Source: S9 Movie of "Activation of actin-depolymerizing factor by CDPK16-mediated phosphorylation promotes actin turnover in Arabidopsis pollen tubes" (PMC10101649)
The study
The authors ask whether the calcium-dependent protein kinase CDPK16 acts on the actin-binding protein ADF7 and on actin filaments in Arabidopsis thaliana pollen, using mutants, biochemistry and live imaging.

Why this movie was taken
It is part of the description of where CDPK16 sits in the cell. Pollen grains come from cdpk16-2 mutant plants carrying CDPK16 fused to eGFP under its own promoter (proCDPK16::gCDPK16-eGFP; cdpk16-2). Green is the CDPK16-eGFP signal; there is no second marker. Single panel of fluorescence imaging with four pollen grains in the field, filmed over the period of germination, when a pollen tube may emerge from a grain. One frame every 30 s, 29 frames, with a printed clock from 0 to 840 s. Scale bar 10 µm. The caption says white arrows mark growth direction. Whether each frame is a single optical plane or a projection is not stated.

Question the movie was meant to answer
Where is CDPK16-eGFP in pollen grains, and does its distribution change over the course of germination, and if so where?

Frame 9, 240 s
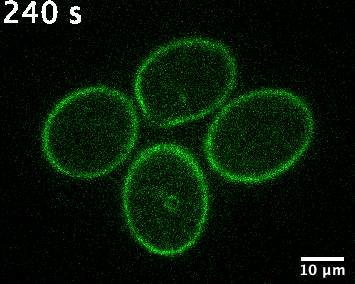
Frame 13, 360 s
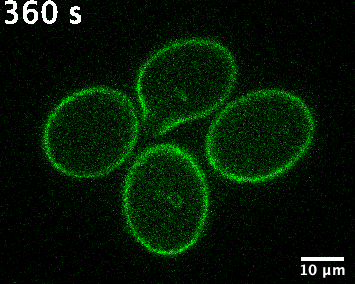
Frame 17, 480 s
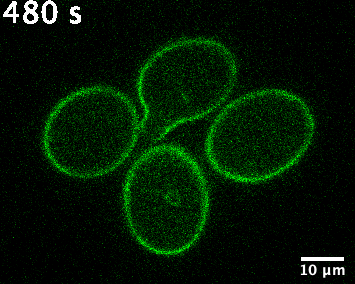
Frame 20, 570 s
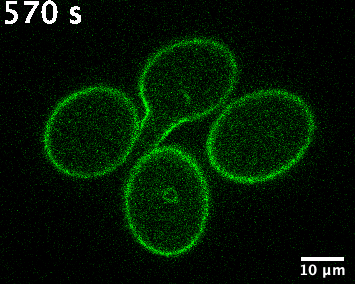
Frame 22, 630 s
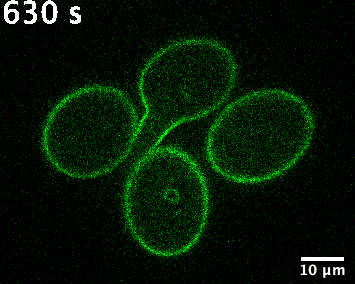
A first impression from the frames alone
The tip stays poor in kinase while it grows and fills in once advance has slowed. Frames: labelled flanks extend behind a faint cytoplasm-filled front until 570 s. A closed apex is first resolved at 660 s, then moves by less than about half a micrometre while its label rises to about three-quarters of the shank level at 840 s; the shanks do not change. Known: pollen tube tips are sites of intense exocytosis. Inference: tip label may report the balance between delivery of unlabelled membrane and slower binding of the kinase from cytoplasm, so it would recover when secretion slows. That would place CDPK16 chiefly on maturing membrane. The dome coming into focus or overlapping the lowest grain's rim could give the same rise.

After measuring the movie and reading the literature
Pollen tube tip brightens after it stops advancing
In one germinating pollen grain, the new tube's front carried little of a membrane-bound enzyme while it advanced, then gained clear label within about three minutes of ceasing to move in the image, although a tube turning out of the focal plane could look the same.

This rests on one tube (1 of 1), and the two tests that would settle it, a z-stack and a membrane dye during the arrest, cannot be run on this movie.

A pollen tube grows only at its apex, and many membrane proteins sit on its flanks but not there. The source paper reports this for CDPK16. The first reader saw something further: the apex of the emerging tube fills with label after it stops advancing.

The pixel record agrees. The front advanced at about 0.8 µm/min as a faint cytoplasmic edge between bright flanks. It reached the gap between the left and lowest grains at about 660-690 s, then stayed within 0.3 µm for 150 s while its label rose 1.8-fold. The clearest place to judge is the left shoulder, in the dark gap between neighbours. There, their rims plus tube cytoplasm would give about 60 units; 136 were measured, in a thin ridge. Overlap therefore fails on that side, although it contaminates the right. Neighbouring grains away from the contact stayed steady.

Two details need correction. The stop looks abrupt; gradual slowing was not measured. The shanks are constant only late: flank points brightened for minutes after the tip passed, and finally up to a third of their pixels are clipped.

The cause is untested. The tube met an obstacle and the lowest grain's rim shifted slightly. If the tube turned up or down, the closed contour is side wall, which is bright anyway. I found no haze in the gap beyond the dome and only a slight rise inside the lowest grain, but an optical slice could hide such a tube. The other reading is real entry of the kinase into an arrested apex. In Fig 6C FM4-64 marks an apex where CDPK16 is scarce, so depletion is not absent membrane.

S10 repeats the poor apex but not the fill-in: during short pauses nothing rose. Nor does it support dilution by secreted membrane, since apical label did not follow speed and the depleted zone did not lengthen with it.

The behaviour has precedents. REN4, in Arabidopsis, is excluded from the apical membrane in fast growth and appears there when elongation ceases. SYP124 seemed to spread to the extreme apex in slowed or stopped tobacco tubes. Fig 6A shows this field without remark on the fill-in, S13 Fig does not address it, and I found no report for CDPK16. At best this is a known kind of behaviour in a new protein.

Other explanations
1. The tube was deflected out of the focal plane, so the closed contour is a section of side wall, not apex. About 40%. For: advance ended abruptly at an obstacle; side wall is already bright; a steeper wall brightens in an optical slice; inside the lowest grain at (152,162) signal rose slightly, 44 to 54. Against, weakly: no haze appeared in the gap beyond the dome, (131,158) 38 to 28 and (134,156) 44 to 38, nor at (150,170), 40 to 38. A thin slice would hide a tube above or below, so this does not exclude it.

2. Membrane folded or crowded against the grains: about 10%; untested without a membrane dye. The lowest grain's rim shifted at the contact, (136,158) 75 to 55 and (146,160) 80 to 101, consistent with pressing.

3. Static overlap with neighbour rims: under 5% for the left shoulder; a real contaminant for the right half. 

4. Stage focus drift or bleaching: under 5%.

5. The reader's secretion-dilution model, a subset of the best explanation: about 12%. For: flank points brighten over minutes after the tip passes. Against: in S10 the half-level distance did not lengthen with speed (rho -0.76 with trailing rate, confounded with time) and apex label did not follow rate (rho -0.17, p 0.4).

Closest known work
Nearest: PMC6030205 (opened). REN4-GFP in Arabidopsis tubes is lateral and excluded from the apical PM in fast growth; its apical distribution is associated with cessation of elongation, and its exclusion is followed by rapid growth; lateral diffusion proposed. Same: behaviour and species. Different: another protein, elongated tubes, reversible. Left as new: only the protein (CDPK16) and the setting (a just-emerged tube meeting an obstacle), in one tube.

PMC3095309 (opened): GFP-SYP124, higher on flanks 10-25 µm behind the tip, seemed to spread to the extreme apex when tubes slowed or stopped (tobacco; syntaxin; non-growing n = 3).

PMC7224221 (opened): AHA6/8/9-GFP excluded from the apex; no fill-in on arrest in passages read.

PMC7238183 (opened): NtPLC3 subapical domain keeps its distance from the growing tip; no arrest case found.

PMC5973587 (opened): ZmCPK32 on PM and puncta throughout the tube.

PMC4404733 (opened): live germination; vesicle-linked ARO1 falls as growth arrests; different marker, opposite direction.

PMC5293803 (opened): review of secretion models.

PMC9935832 (not opened): CDPK16 in roots.

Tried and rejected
Static overlap with neighbour rims (rejected for the left shoulder). Frame duplication, drift, bleaching. Growth-rate test in S10: the apex did not follow rate; a check used cruder tip segmentation and was superseded. Search for haze from an out-of-plane tube: none in the gap, a slight rise inside the lowest grain; inconclusive. Matching rise times of flank and apex as support for a membrane-age model: dropped, because flank rise times scatter (174-687 s), flank pixels clip and S10 did not support it. Most automated rim-width fits in a check hit search limits and were discarded.

